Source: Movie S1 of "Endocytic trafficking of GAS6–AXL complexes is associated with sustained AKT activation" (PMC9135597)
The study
The authors examine how the receptor tyrosine kinase AXL is taken up and trafficked in cultured human cancer cells after its ligand GAS6 is added, and how this relates to signalling inside the cell.

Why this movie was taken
Proteins of clathrin-mediated endocytosis had been found close to AXL in an earlier proximity-labelling screen, so the authors filmed AXL together with a clathrin marker. Living, serum-starved LN229 glioblastoma cells express AXL-EGFP (receptor; shown green) and mRFP-CLC (clathrin light chain, marking clathrin-coated structures; shown red); overlap of the two appears yellow. Single merged panel. Total internal reflection fluorescence (TIRF) microscopy shows only a thin layer at the cell surface facing the coverslip; images were deconvolved. GAS6 was added before the first frame, which was taken about 1 min (± 30 s) after addition. One frame every 20 s; printed clock 00:01:00 to 00:10:00. Scale bar 20 µm.

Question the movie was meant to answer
How are AXL and clathrin light chain distributed relative to each other near the cell surface in the minutes after GAS6 addition?

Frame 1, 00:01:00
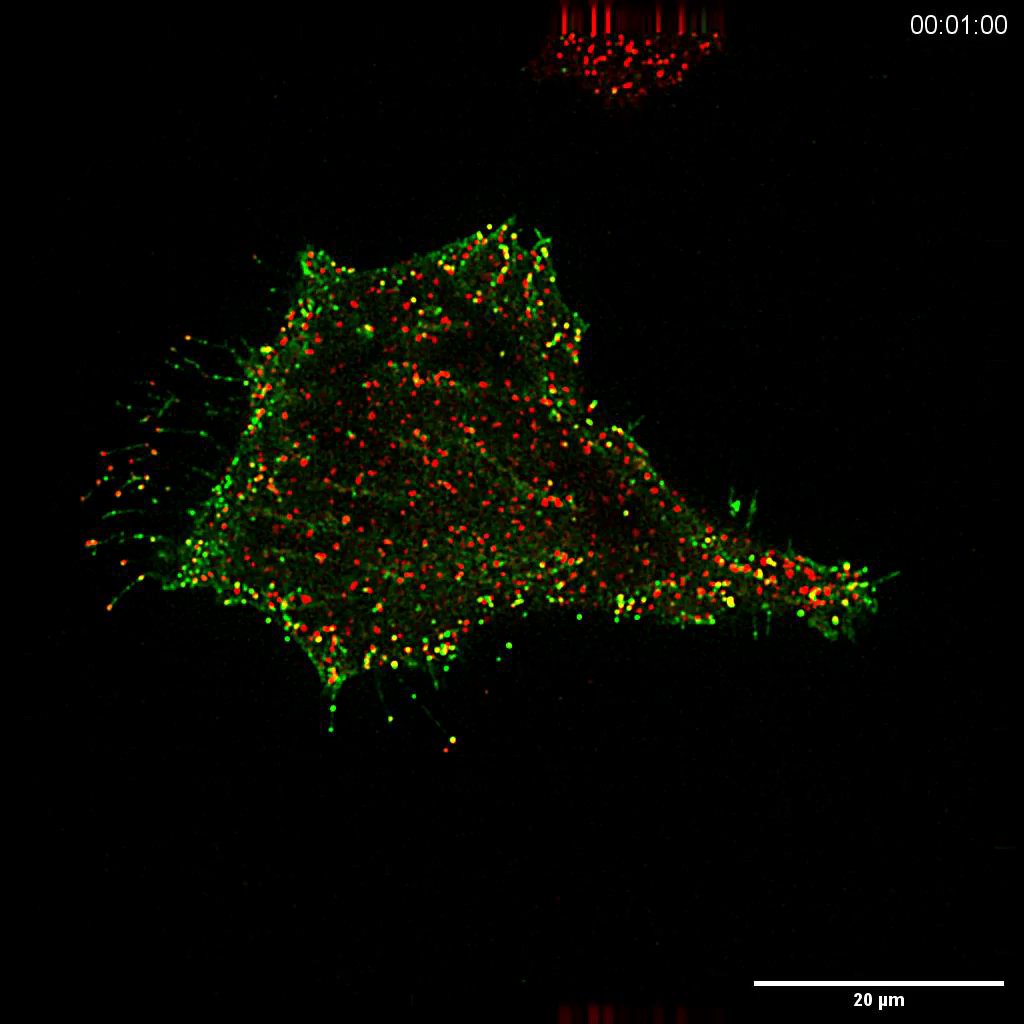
A glioblastoma cell has AXL, a receptor tyrosine kinase, spread through its plasma membrane alongside a dense set of clathrin-coated structures, which can gather receptors and carry them inside. From other work, GAS6 binding brings AXL molecules together and activates their kinase domains. Adaptors can then draw activated receptors into pits, where clathrin assembles as the membrane bends, until dynamin cuts the vesicle free, typically within a minute or so. The experiment asks whether AXL enters these structures after GAS6; TIRF sees only the underside, so a departing vesicle should fade.

About a minute into stimulation, AXL forms a faint, grainy layer across the underside and is enriched in puncta at the margins, the narrow extension and the thin fibres beyond the edge, probably filopodia or retraction fibres. Clathrin puncta stud the whole underside. Many at the periphery coincide with AXL, whereas most central ones carry little detectable AXL, so receptor loading is uneven. GAS6 may reach the edge sooner than the tight gap beneath the cell, or AXL may already have been concentrated there; without a pre-GAS6 frame, this overlap cannot be credited to ligand. The neighbouring cell shows clathrin puncta but little AXL, probably reflecting low AXL-EGFP expression.

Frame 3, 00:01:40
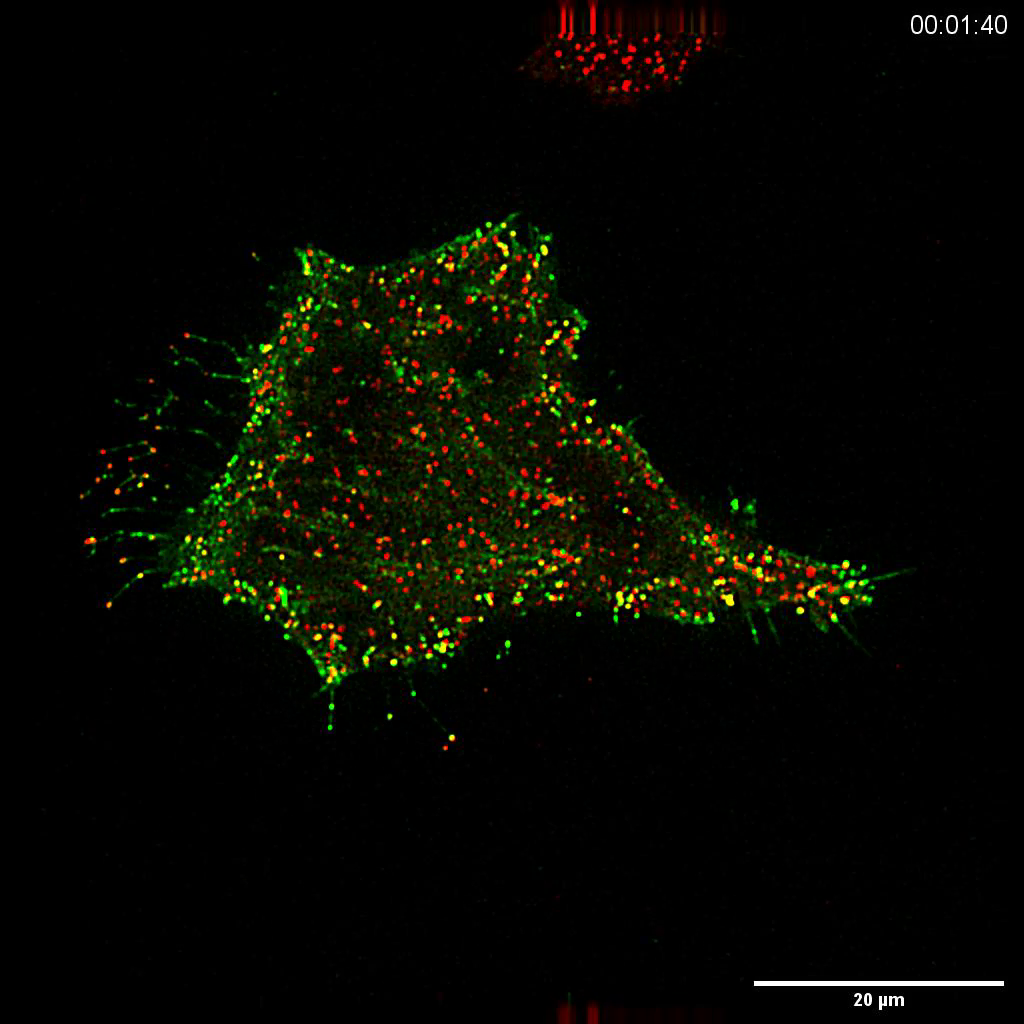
Clathrin-coated structures are turning over beneath the cell while AXL stays concentrated in a mainly peripheral subset. In the deep interior only about 40% of the clathrin puncta are still in place after these 40 seconds, against about 70% along the margin. That is consistent with pits assembling and then either pinching off or collapsing, outcomes that 20-second sampling cannot separate. Many AXL-positive clathrin structures along the margins persist, so overlap does not yet demonstrate uptake.

AXL also collects in larger, clathrin-poor membrane. Just inside the lower left margin an AXL body appears at 00:01:20 and is about 1.5 µm long by 00:01:40, too large for a single coated vesicle. A few bright AXL puncta stand out in the upper interior, some with clathrin and some without. The clathrin-poor ones could be receptor clusters, uncoated vesicles or endosomes near the membrane.

The narrow extension sends out thin AXL-bearing protrusions from its tip and lower edge, probably actin-driven filopodia. GAS6–AXL signalling can stimulate actin remodelling, but ordinary protrusive activity would look the same. By contrast, the fibres on the opposite side barely move and keep most of their clathrin puncta, favouring anchored retraction fibres there.

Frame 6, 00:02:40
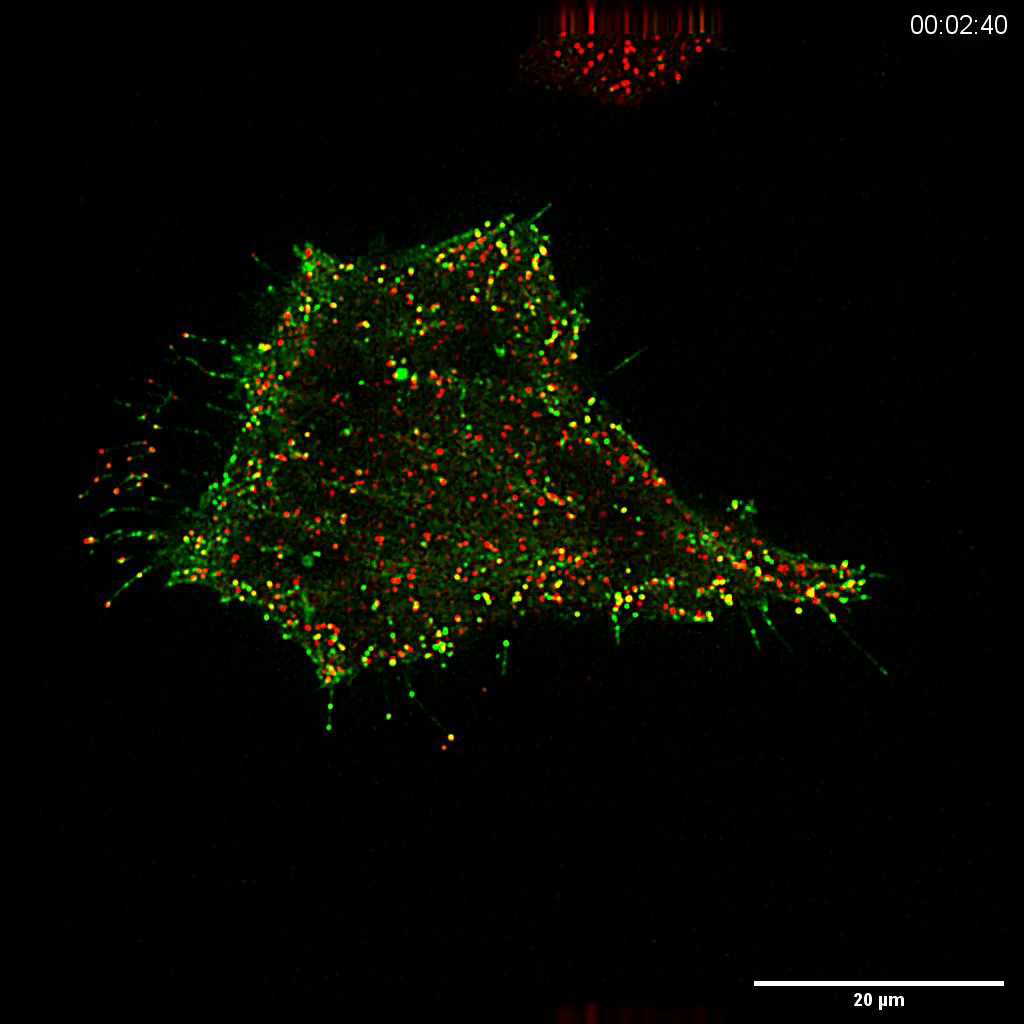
AXL is now turning up in more of the clathrin-coated structures beneath the upper interior, from about a third at 00:01:00 to about half, where chance alignment alone would give roughly a quarter. Receptor loading seems to be spreading inward from the margin, as expected if GAS6-bound AXL is captured by newly forming pits. AXL-poor clathrin puncta are also lost there, which raises the loaded fraction too. Clathrin dims mainly beneath the centre, while the margin and the neighbouring cell hold nearly steady, so bleaching is a poor explanation. Individual pits still cannot be followed to scission.

Some AXL sits in larger, clathrin-poor bodies. Between 00:01:40 and 00:02:00, a small AXL patch in the upper interior gives way to a bright body about 1 µm across, still bright at 00:02:40. The body near the lower left margin thins into streaks by then, and an AXL ring about 0.8 µm across lies nearby, as expected of a membrane-bounded vacuole. These could be endosomes or macropinosomes, and the solid ones receptor clusters. In other cells, AXL kinase activity drives uptake by macropinocytosis (PMC12455926).

The cell also extends AXL-bearing filopodia from its upper corner, the margin facing the narrow extension and its underside, while the opposite fibres remain anchored.

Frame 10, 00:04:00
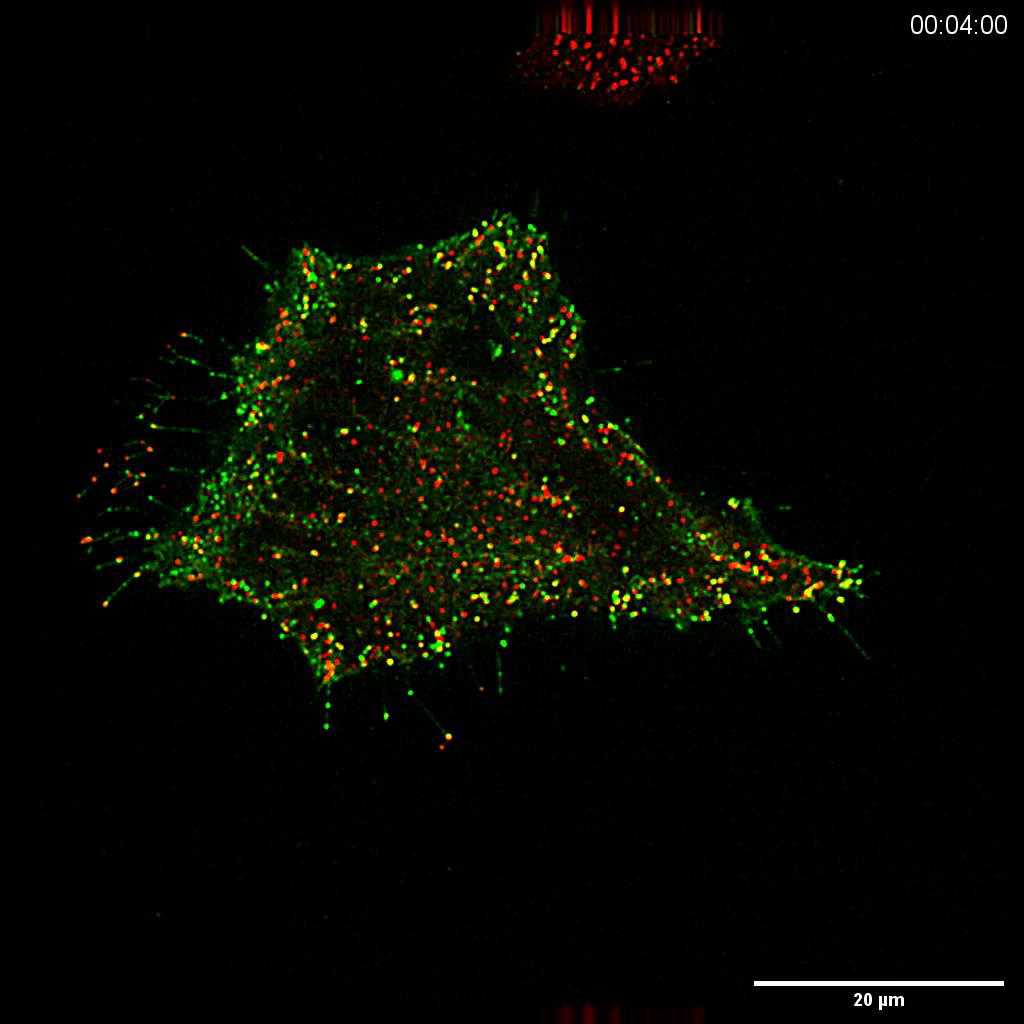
AXL still occupies two kinds of structure: small puncta that coincide with clathrin and larger bodies that carry little of it. Overlap remains common along the margins and in about half of the upper interior puncta, while many central clathrin structures stay AXL-poor, so the inward spread of loading has not clearly advanced. Clathrin structures keep turning over, but no AXL punctum can be followed to scission.

The large body in the upper interior shrinks and dims by 00:03:20, then is bright again by 00:03:40. That favours an internal compartment, such as an endosome or macropinosome, moving slightly in and out of the evanescent field over a fixed membrane cluster, though a second body could have replaced it. Near the lower left margin, where AXL had thinned into streaks, a compact clathrin-poor body is present by 00:03:00 and persists. A third, irregular AXL body in the upper interior, on the side toward the narrow extension, has built up from a small punctum and stays in place through 00:04:00. None shows how it formed, so clathrin-independent uptake remains a possibility only.

Filopodia extend, swing and shorten, including a retracting one beneath the narrow extension; the anchored fibres barely change.

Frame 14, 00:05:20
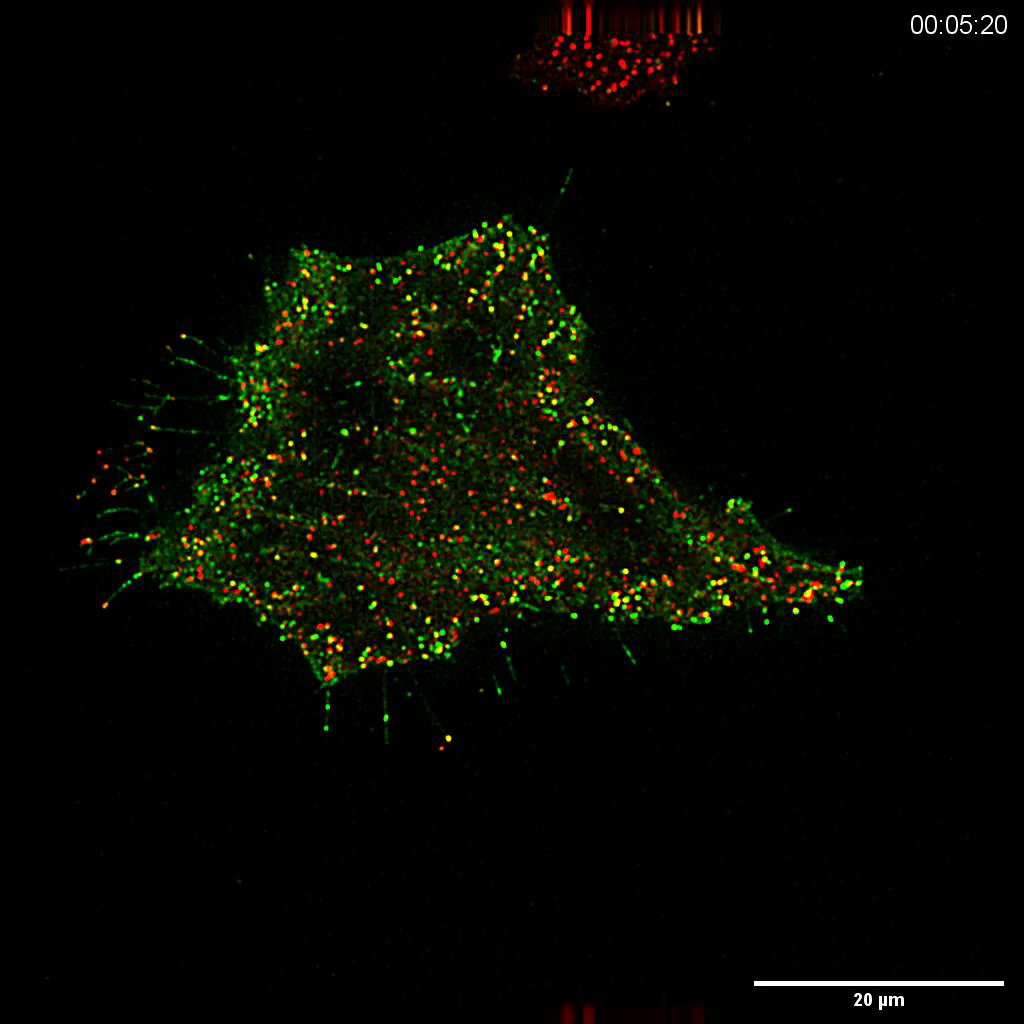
AXL now appears in short-lived tubules as well as puncta, suggesting that some of the receptor is in endosomal membrane close to the surface. At 00:04:40 and 00:05:00, thin, clathrin-poor AXL threads about 2–3 µm long lie around the irregular AXL body in the upper interior; by 00:05:20 the long ones are gone and shorter rods remain, but the body itself stays. A lasting body with brief tubules around it is what a sorting endosome would look like. Macropinosomes also form recycling tubules in other cells (PMC8325962), and narrow folds of the plasma membrane could look similar. The tubules might carry AXL inward or return it to the surface.

The other two large clathrin-poor bodies prove transient: the lower-left one shrinks to a short rod by 00:04:40 and is only a faint trace at 00:05:00, while the one in the upper interior dims from 00:04:20 and is no longer distinct by 00:05:00. They probably moved deeper or broke up.

AXL–clathrin overlap remains strongest near the margins. The upper corner extends a filopodium several micrometres, while those at the narrow tip shorten.

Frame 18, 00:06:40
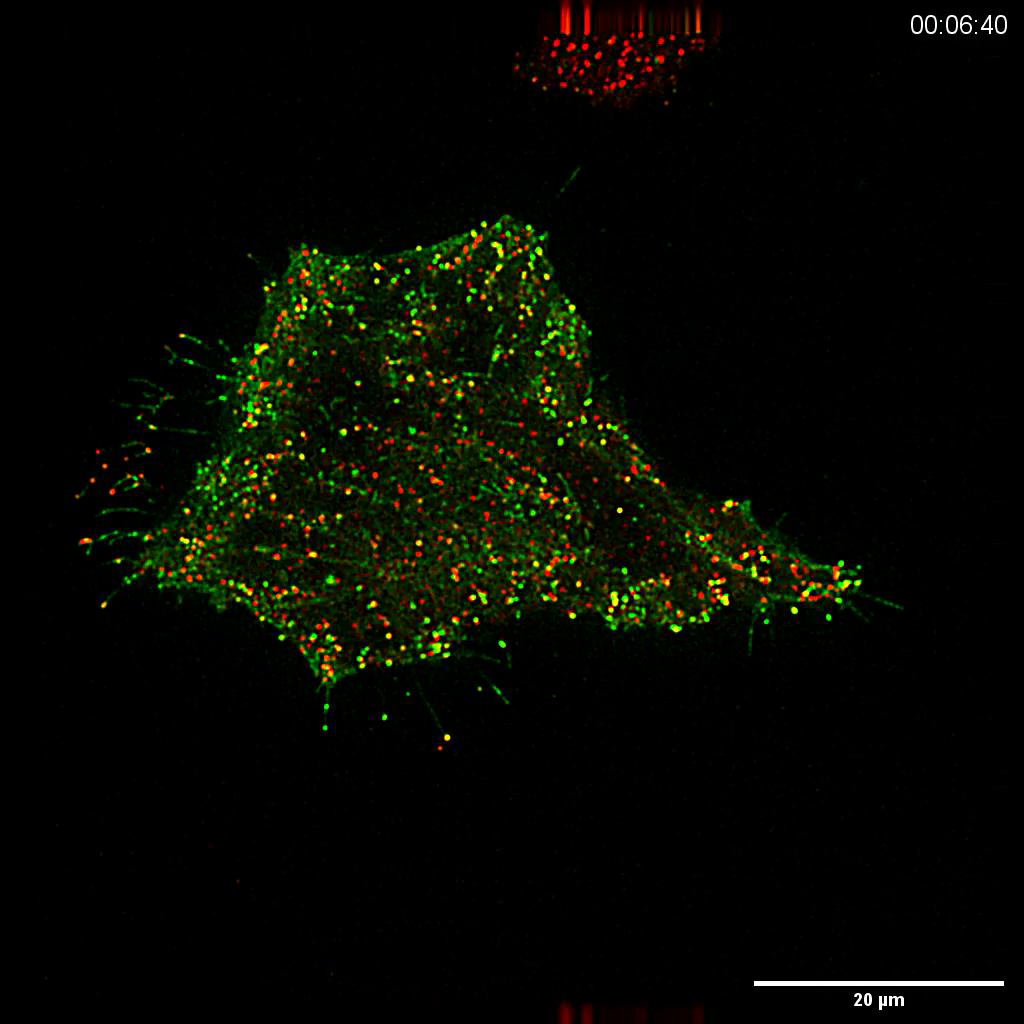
AXL is entering more elongated membrane structures, with thin, clathrin-poor rods and threads now scattered through much of the interior rather than mostly around the irregular body in the upper region. Some outlast the earlier tubules: two roughly parallel rods, 2–3 µm long, stay in nearly the same place from 00:05:40 to 00:06:20, and one of them is still there, shorter and dimmer, at 00:06:40. By then the irregular body has threads reaching out on both sides of it, one of them bending at its end, so the same compartment seems to give rise to tubules repeatedly. Tubular endosomes held along microtubules would fit, as would membrane folds; without an endosomal marker or the fate of single carriers, neither inward transport nor recycling is established.

AXL puncta in the deep interior have nearly doubled since 00:01:00, and about two-thirds of the clathrin puncta in the upper interior now carry AXL. About half of that overlap would arise by chance at this crowding, so real loading has increased by less than the figure suggests. Margins stay at about three-quarters.

The narrow tip grows new filopodia by 00:06:00, which lengthen to several micrometres. The upper-corner filopodium loses its visible base, probably by lifting away from the glass.

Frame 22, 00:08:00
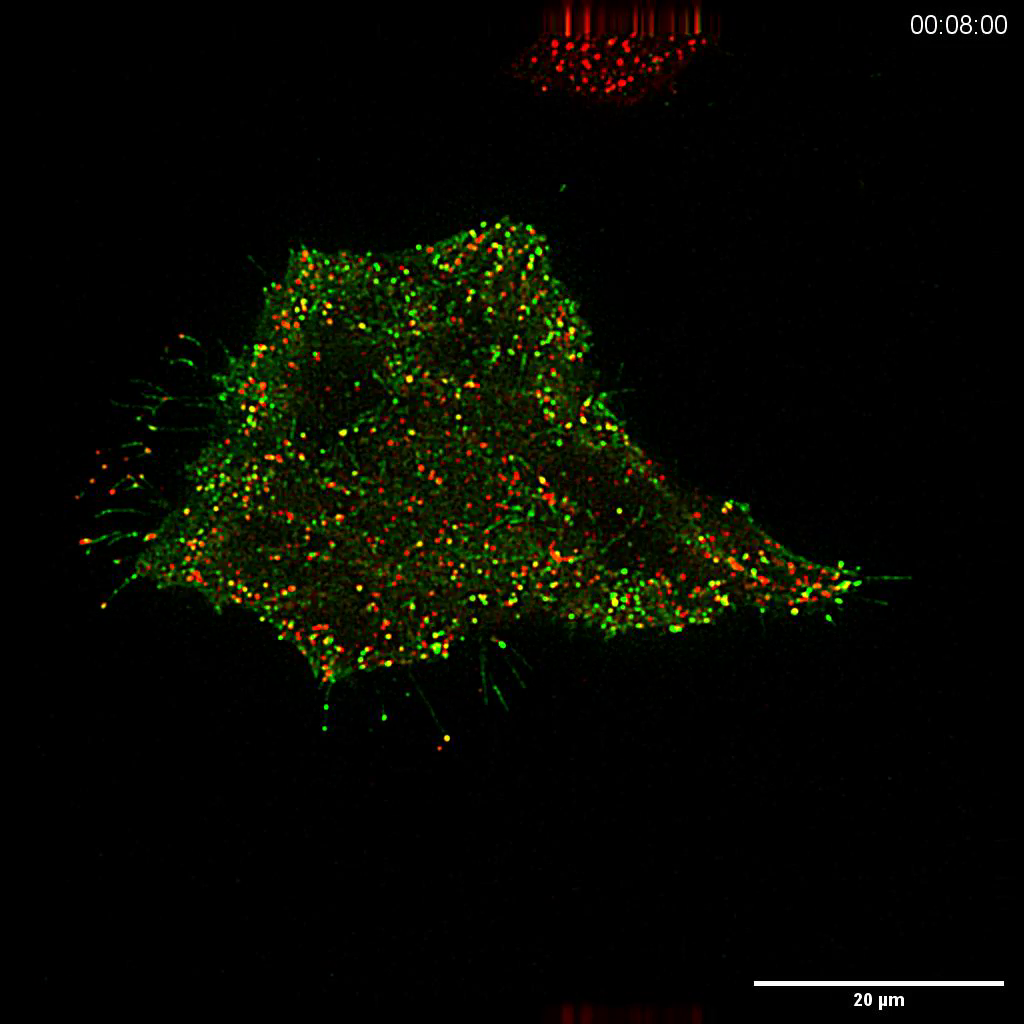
AXL keeps cycling through short-lived tubular membrane near the cell surface, and the busiest site shifts from frame to frame. A straight, clathrin-poor thread in the upper interior lengthens to about 3 µm by 00:07:20, dims in place at 00:07:40 and is a fragment at 00:08:00. From 00:07:40 short rods crowd together in the interior toward the narrow extension. Some lie beside irregular, clathrin-rich bodies up to about 2 µm long. These sites have held clustered clathrin since 00:01:00 but change shape between frames, as expected of a clathrin plaque or a tight cluster of pits; in other cells, plaques are places where pits form and pinch off (PMC5511353). Closeness does not show that the tubules arise there.

AXL and clathrin still share many puncta, especially at the margins. At one isolated punctum near the base of the extension, AXL stays bright while clathrin fades by 00:07:40 and returns by 00:08:00. A lasting AXL cluster that loses and regains its coat fits repeated pit formation at one spot, which is known from the adherent surface of other cells (PMC2731173), better than a single stalled pit, though small movements in depth could contribute.

The cell also reshapes its protrusions: filopodia grow from the margin above the extension, others fan out beneath the cell, and the upper-corner one shrinks to a small remnant. The anchored fibres remain largely in place.

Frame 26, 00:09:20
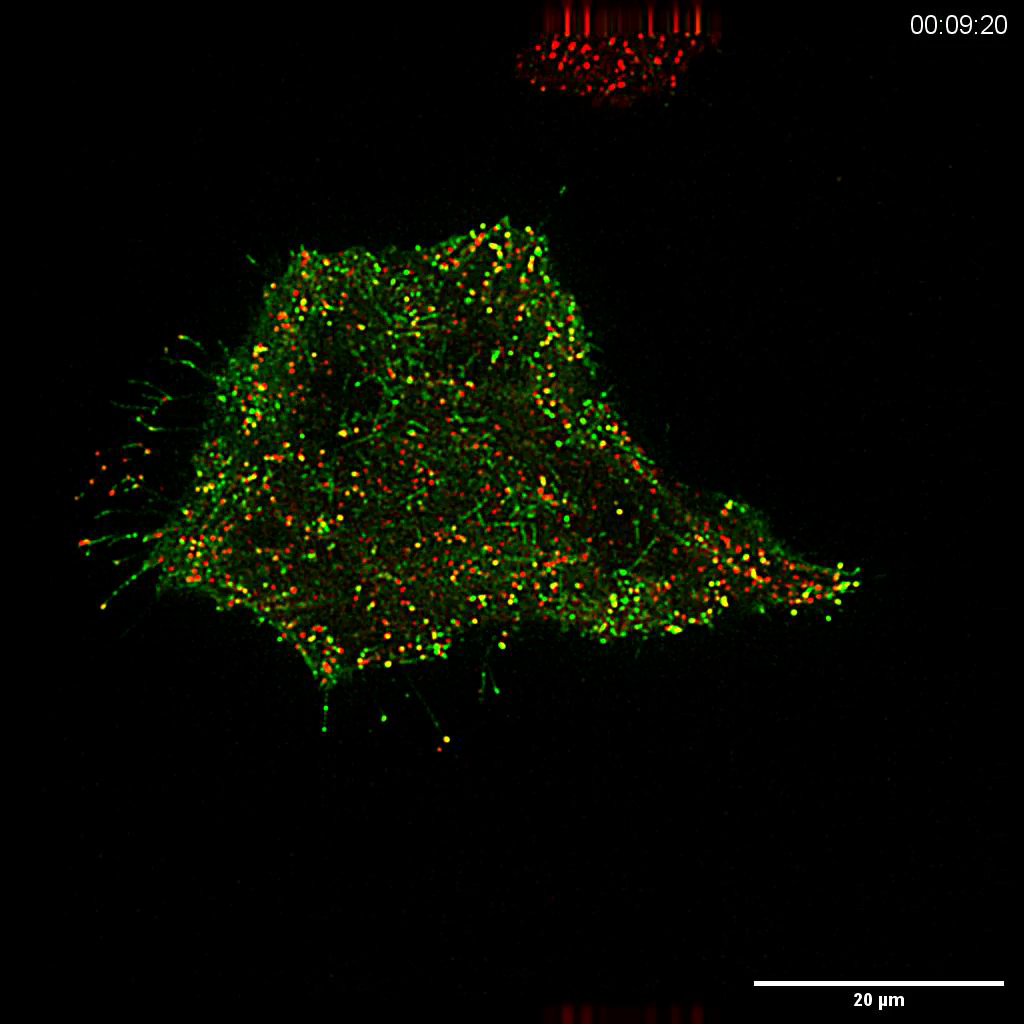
AXL now occupies more tubular membrane close to the coverslip, with clathrin-poor rods and threads across both the upper interior and the region toward the extension by 00:09:00. Many rearrange within 20 seconds, but one upright thread at left of centre stays nearly in place from 00:08:20 to 00:09:00, leaving only a short remnant at 00:09:20. Carriers moving or pausing along microtubules could explain this mixture. The increase may reflect AXL accumulating in endosomes after uptake, but direction of transport remains unknown.

Clathrin–AXL overlap continues, and the isolated punctum near the extension keeps its AXL, with clathrin strong again by 00:09:00. One of the larger clathrin bodies partly separates into smaller pieces at 00:08:20 and 00:08:40, then is again a continuous body 1–2 µm long in the same place at 00:09:00. Rearrangement around a fixed site fits a plaque or a lasting cluster of pits better than a mobile endosome.

The cell withdraws most of its tip filopodium by 00:09:20 after extending it slightly until 00:08:40. The upper-corner filopodium briefly becomes visible again, then shrinks, while the fan below the cell shortens.

